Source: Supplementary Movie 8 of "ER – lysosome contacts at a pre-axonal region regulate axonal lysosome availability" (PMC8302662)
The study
The authors use cultured rat hippocampal neurons to ask how the shape of the endoplasmic reticulum (ER) relates to the organisation and transport of lysosomes. They alter the ER by knocking down RTN4 and DP1, two proteins that shape ER tubules.

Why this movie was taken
It gives close-up examples of single lysosomes in the soma of live neurons at day 7 in vitro. Top row: control (empty pSuper plasmid). Bottom row: RTN4 plus DP1 shRNAs. Each row has five cropped clips, grouped by the authors into fusion (left two columns) and fission (right three); the printed panel labels are the authors' own interpretation. Green is LAMP1-GFP (late endosomes and lysosomes); magenta is SirLyso (active cathepsin D); overlap looks white. The authors call lysosomes with both signals mature and those with LAMP1 only immature. Cyan and orange arrows mark the lysosomes or parts being followed. The source recordings were 300 s long, one frame per second; no clock is printed, and the clips' start times and playback speed are not known. Scale bar 1 µm.

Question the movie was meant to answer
How do individual lysosomes behave towards one another, in joining and separating, in control and knockdown neurons?

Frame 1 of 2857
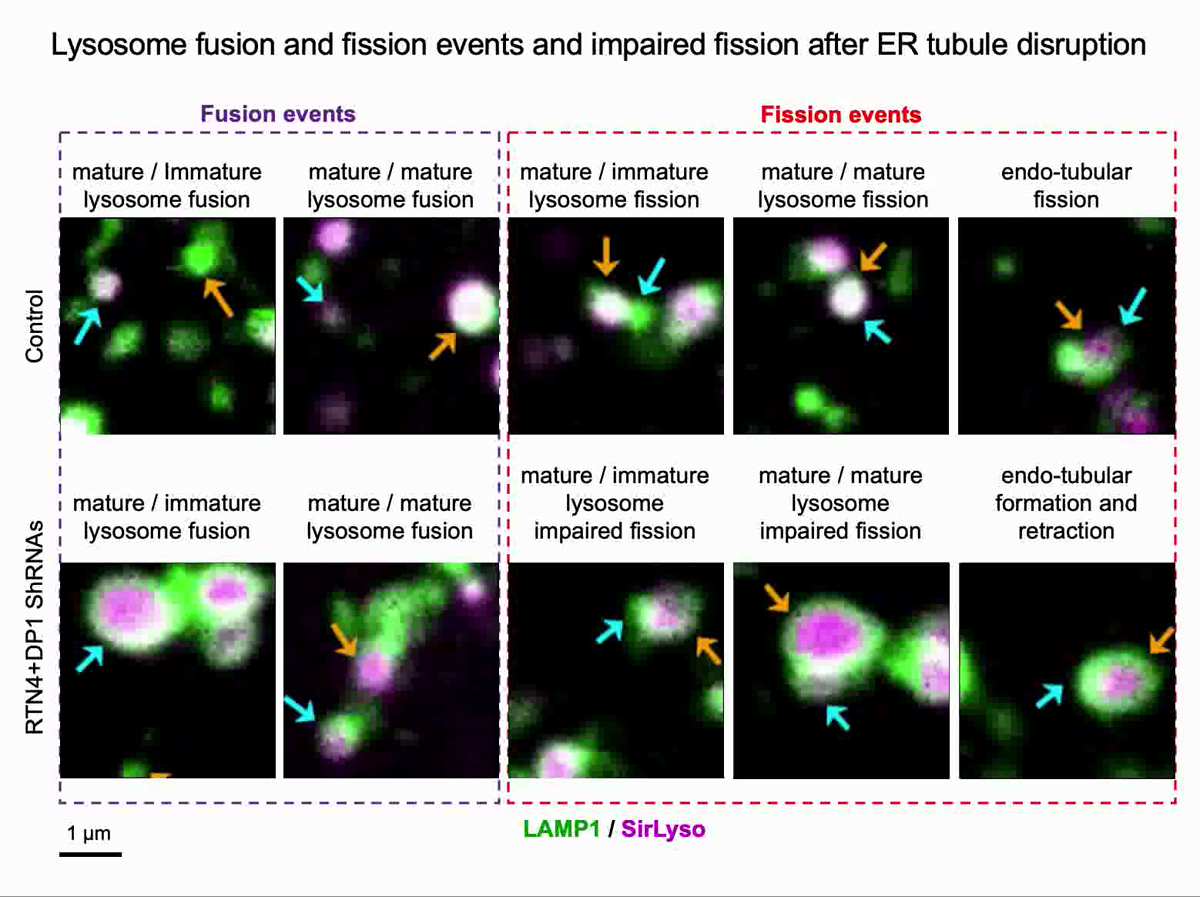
Lysosomes in a neuron's soma are a population that constantly exchanges membrane and cargo. LAMP1-GFP marks the limiting membrane of late endosomes and lysosomes, and SirLyso, a pepstatin-based probe, reports active cathepsin D in the lumen (PMC7757114), so an organelle with both is degradative, while LAMP1 alone suggests one without detectable protease activity. From other cells, fusion is known to use tethers and SNAREs to deliver enzyme and cargo. Fission regenerates smaller carriers from tubules or buds, and ER contacts promote it; losing the ER-shaping protein REEP1 gives mouse neurons more large lysosomes (PMC5412567). RTN4 and DP1 curve ER membrane into tubules, so their knockdown tests whether tubular ER helps lysosomes separate.

At the start, the control fusion partners are still apart, by well over a micrometre, and differ in enzyme content. The control fission candidates are undivided: a cathepsin-rich body abuts a LAMP1-only bud, a bright double-positive lysosome is still one body beside an unmarked neighbour, and a LAMP1-rich body adjoins a SirLyso-positive one. At this resolution, contact cannot be told from a shared membrane. Several knockdown lysosomes are swollen to more than 1 µm, wide enough to resolve a LAMP1 rim around a cathepsin D-filled lumen, which would fit fusion continuing without enough fission. These are selected examples, though, and no joining or separation has yet been shown.

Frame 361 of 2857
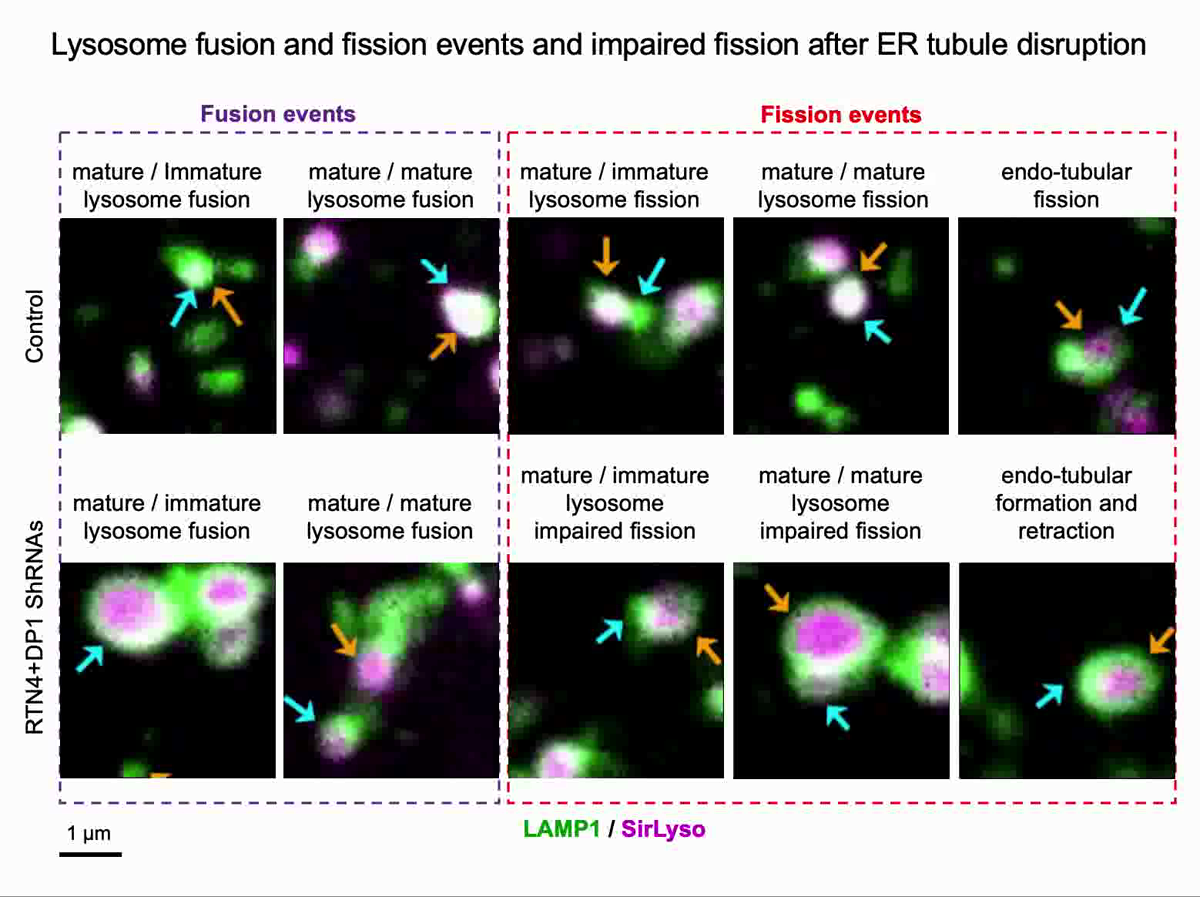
In control neurons, two small cathepsin D-positive lysosomes travel to larger, nearly stationary partners, bringing protease within reach of other compartments. The first crosses about 1.5 µm to the LAMP1-only body. Its SirLyso signal first sits at that body's edge, then becomes a double-positive patch within its outline and stays there. The second barely shifts at first, then covers roughly 2 µm to the bright double-positive lysosome, which now bulges on the side of arrival. Such pauses and runs probably reflect microtubule motors, with tethering holding the partners on contact.

Joining is visible, but membrane fusion is not proven. SirLyso remains a patch in the first pair rather than filling the LAMP1 body, so docking, overlap in depth or incomplete content mixing all remain possible. The second pair has only just met.

The clips evidently play in turn, so the unchanged fission and knockdown lysosomes are on hold and say nothing yet about their stability.

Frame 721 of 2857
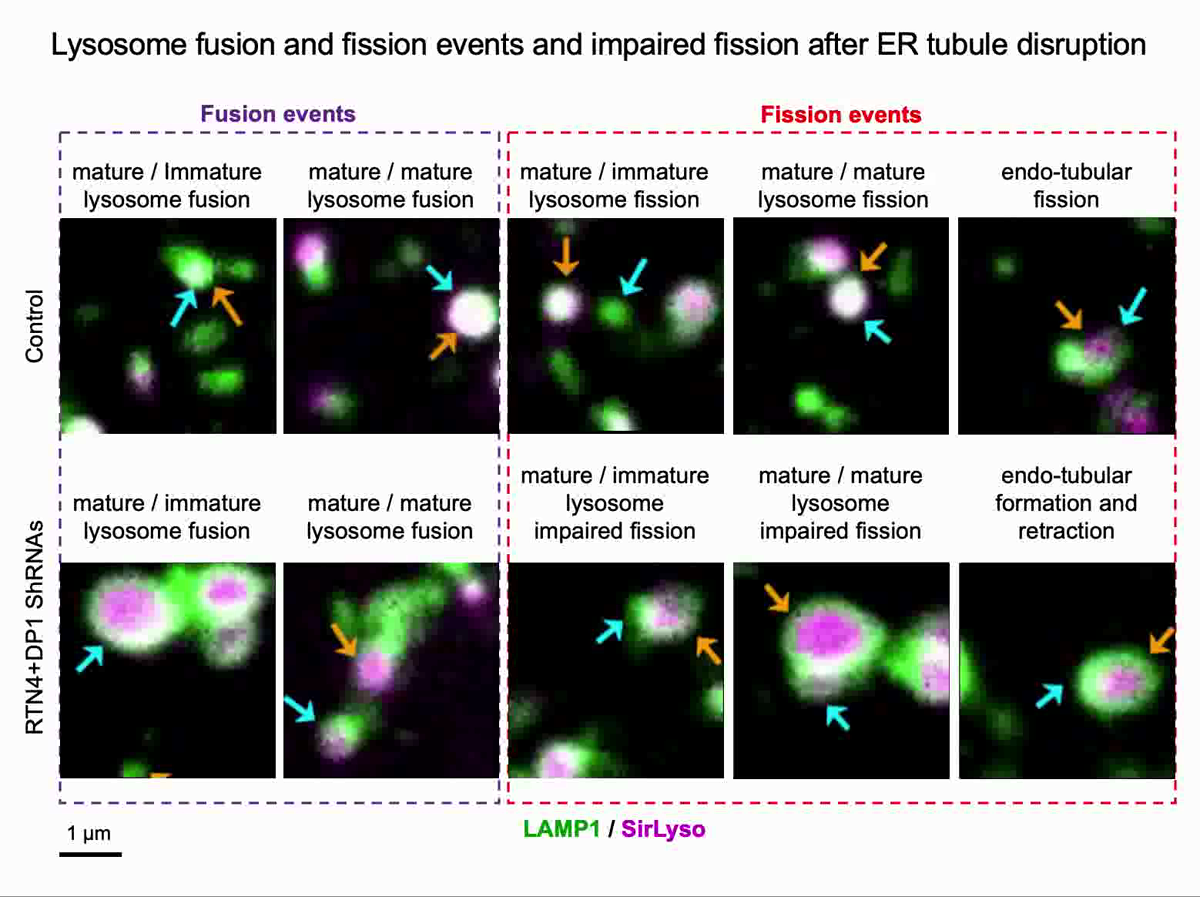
A control lysosome now separates into two bodies with different contents. The cathepsin D-positive body and its LAMP1-only bud first travel together for about 0.55 µm, with their centres holding at 0.45 to 0.5 µm, so something links them. The bud then stops while the body continues, the junction thins, and by about frame 631 a gap opens that falls almost to background, with centres finally 0.85 to 0.95 µm apart. A motor probably pulls the cathepsin-rich body and drags the bud until the link gives way or the bud is held. The SirLyso signal stays with one product, so active protease is kept while LAMP1 membrane leaves, as expected if division sorts membrane from lumen. An ER tubule probably crosses the neck in such events, but the ER is unlabelled here. Two tethered organelles letting go would look similar. Afterwards an elongated LAMP1-only body brushes past the cathepsin-rich product and moves on, so touching alone does not mean joining.

The second fusion pair loses its bulge and rounds into a single body by about frame 406, staying so for the few images left in its clip. This strengthens the case for true fusion, although its saturated signal could hide two overlapping lysosomes. The other clips are still on hold.

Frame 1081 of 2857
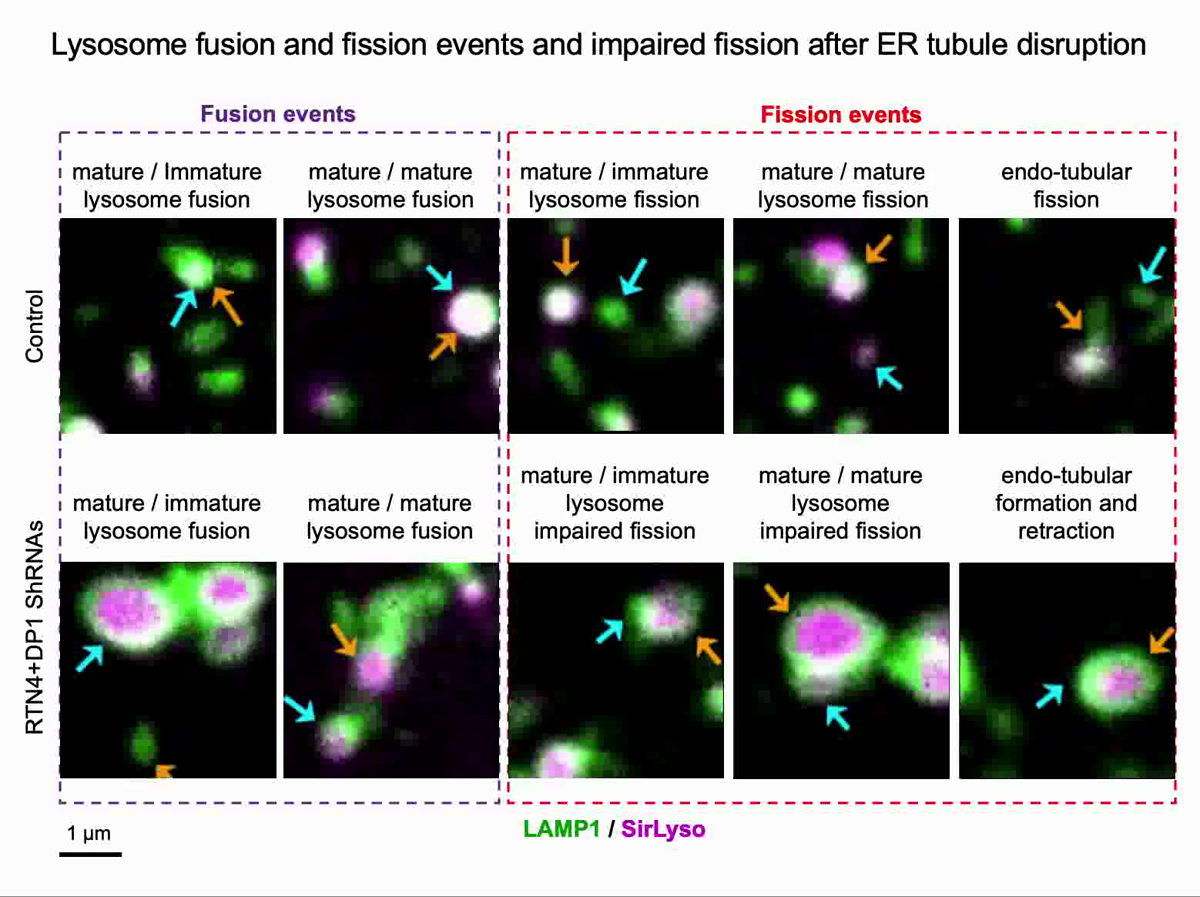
Control lysosomes divide unequally here, by two routes. A bright double-positive lysosome draws out a short SirLyso-positive point and sheds a small body, dim in both LAMP1 and SirLyso. It is free by about frame 771, drifts out to about 1.6 µm, then returns to about 1.2 µm. Some active cathepsin D therefore leaves with the small product, unlike in the first fission, although a small lysosome hidden behind the bright one and released would look similar. The parent meanwhile settles against its SirLyso-rich neighbour.

Later, another lysosome extends a continuous LAMP1-positive, SirLyso-poor tubule whose tip reaches about 1.3 µm from the body's centre. Between frames 1006 and 1011 the outer part becomes a separate LAMP1 piece just beyond the old tip, across a dark gap of about 0.6 µm, while the parent keeps a short stub pointing at it. The parent later extends a second tubule. This fits tubule scission that exports membrane and keeps protease, with the pull probably from kinesin. A faint LAMP1 body passed near the tip earlier, so another origin for the piece is possible but less likely.

In the knockdown, a LAMP1-only body has just started toward a swollen lysosome, still roughly 2 µm away.

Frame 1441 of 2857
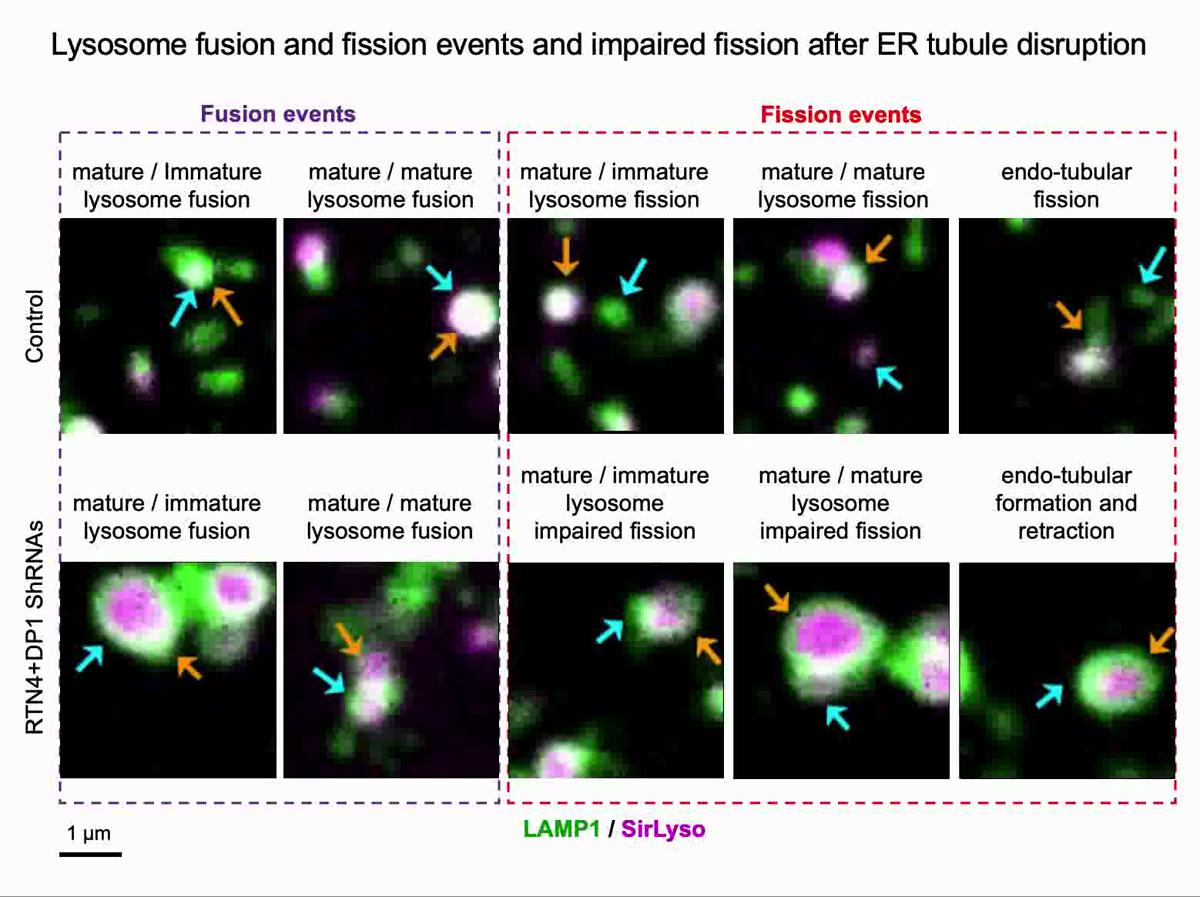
Lysosomes in the knockdown neurons can still travel to each other and join, so RTN4 and DP1 loss does not abolish these steps. The LAMP1-only body quickly covers about 1.5 µm to the swollen lysosome, where it appears as a pointed LAMP1 bulge. The bulge then flattens into a rounded rim while the SirLyso-filled lumen remains in the body. This is how fusion would look if the newcomer's membrane spread into the larger one under tension, though the LAMP1-only body could also be pressed flat or hidden against the rim.

The second pair, two cathepsin D-positive lysosomes, starts about 1.2 µm apart and closes that gap in one short step, probably motor-driven, to form a single elongated signal. Two SirLyso foci then reappear, up to about 0.55 µm apart near frame 1421, before drawing together again by 1441. This reversal fits two docked lysosomes, or incomplete mixing, at least as well as completed fusion. Meanwhile the long LAMP1-rich compartment that was continuous with the target pulls away, leaving only dim signal between them. Some knockdown contacts can therefore be undone, whether by undocking or by thinning of a shared membrane.

Continued joining with less division would enlarge lysosomes, but two chosen clips cannot give a fusion rate. The knockdown fission clips are still on hold.

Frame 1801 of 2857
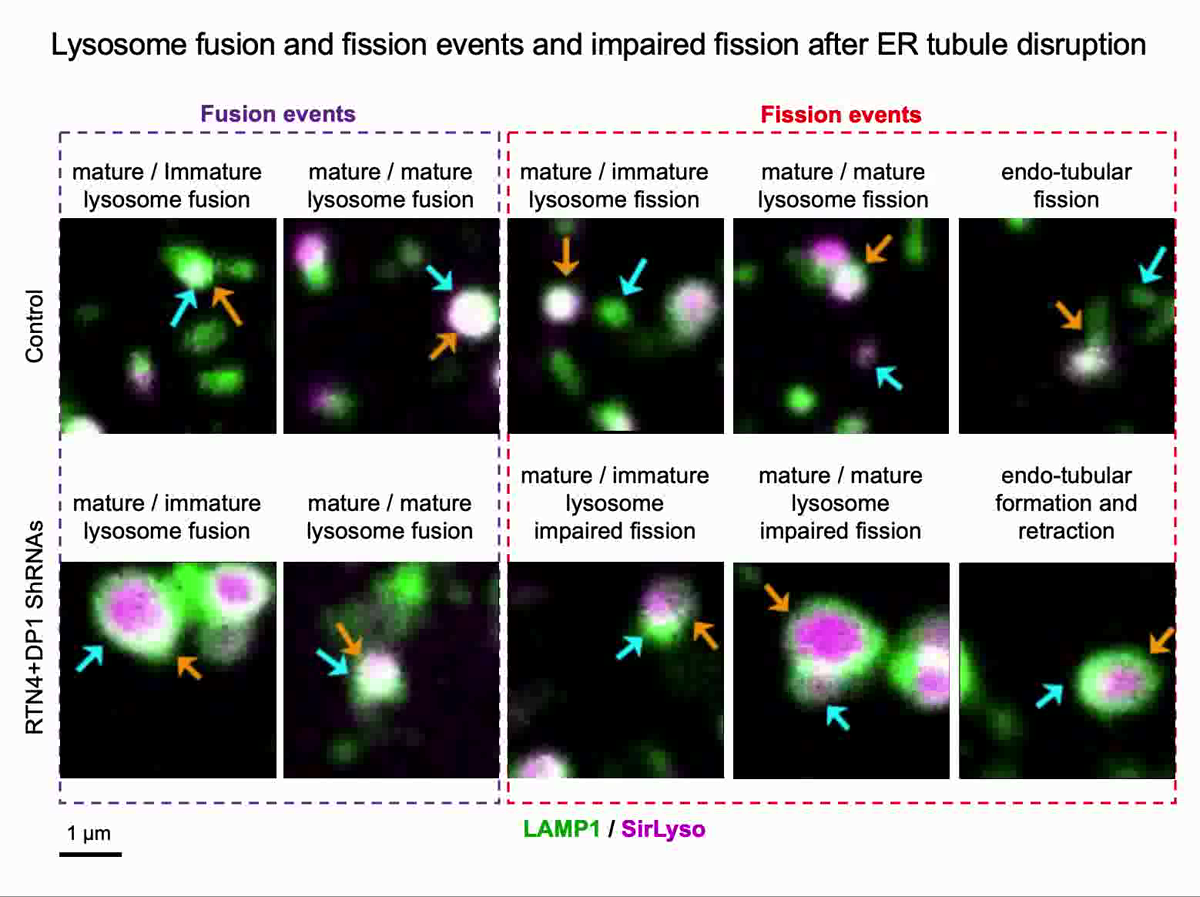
In the knockdown neuron, a LAMP1-only body twice pulls away from its cathepsin D-positive partner but never gets free. It shifts around the partner's edge, stretches out until their centres are about 0.6 µm apart, recoils to roughly 0.35 µm, extends again briefly and returns. The junction never goes dark, staying far above background, whereas in the control pair it fell almost to background. Pulling force is therefore probably present, from motors or moving cytoplasm, and the missing step looks like scission: a persistent membrane neck under tension would draw the bud back. With less tubular ER, the neck may lack the contact that helps constrict or cut it, though the ER is unseen here; in other cells, buds stall before fission when ER is not recruited to them (PMC9274145). Two tethered, separate lysosomes could behave the same way. SirLyso stays on its own side, as in the control that divided.

The second knockdown fusion pair compacts into one rounded body with a single SirLyso focus. This favours fusion, but the pair had looked single once before and then shown two foci again, and its clip ends soon afterwards. In the next clip, a dim bud has barely begun to shift on a swollen lysosome.

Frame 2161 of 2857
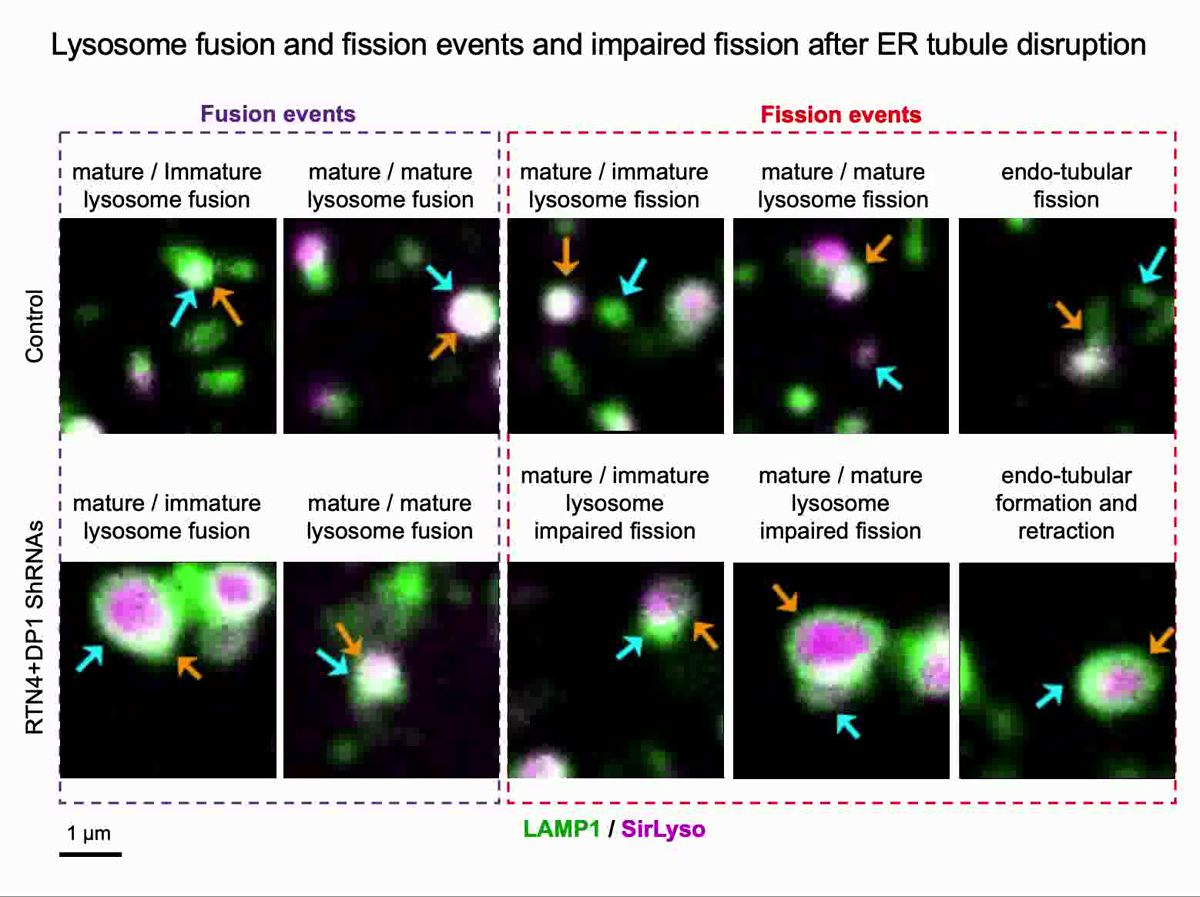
The swollen knockdown lysosome and its small partner stay pressed together through this stretch, changing shape but not separating. The smaller body broadens and shifts slightly along the underside of the large one, then looks a little flatter, yet no neck thins and no dark gap opens. Their centres remain roughly 0.8 µm apart. Compared with the repeated pulling in the previous knockdown clip, this pair shows little sign of sustained outward force, so weak traction could explain the lack of division as well as failed scission.

The cathepsin D-rich lumen stays in the large body, while the smaller one is dim in both SirLyso and LAMP1, and a bright double-positive band persists between them. A wide open connection would probably let soluble contents even out, so the lumens are either joined by a very narrow neck or already separate in two docked lysosomes. Meanwhile the neighbouring lysosome, which had been touching the large one, moves off by about 0.3 µm, comes most of the way back and moves off again, with a faint LAMP1 bridge remaining. This contact loosens and tightens, but the movie does not show it fully broken. The tubule clip is still on hold.

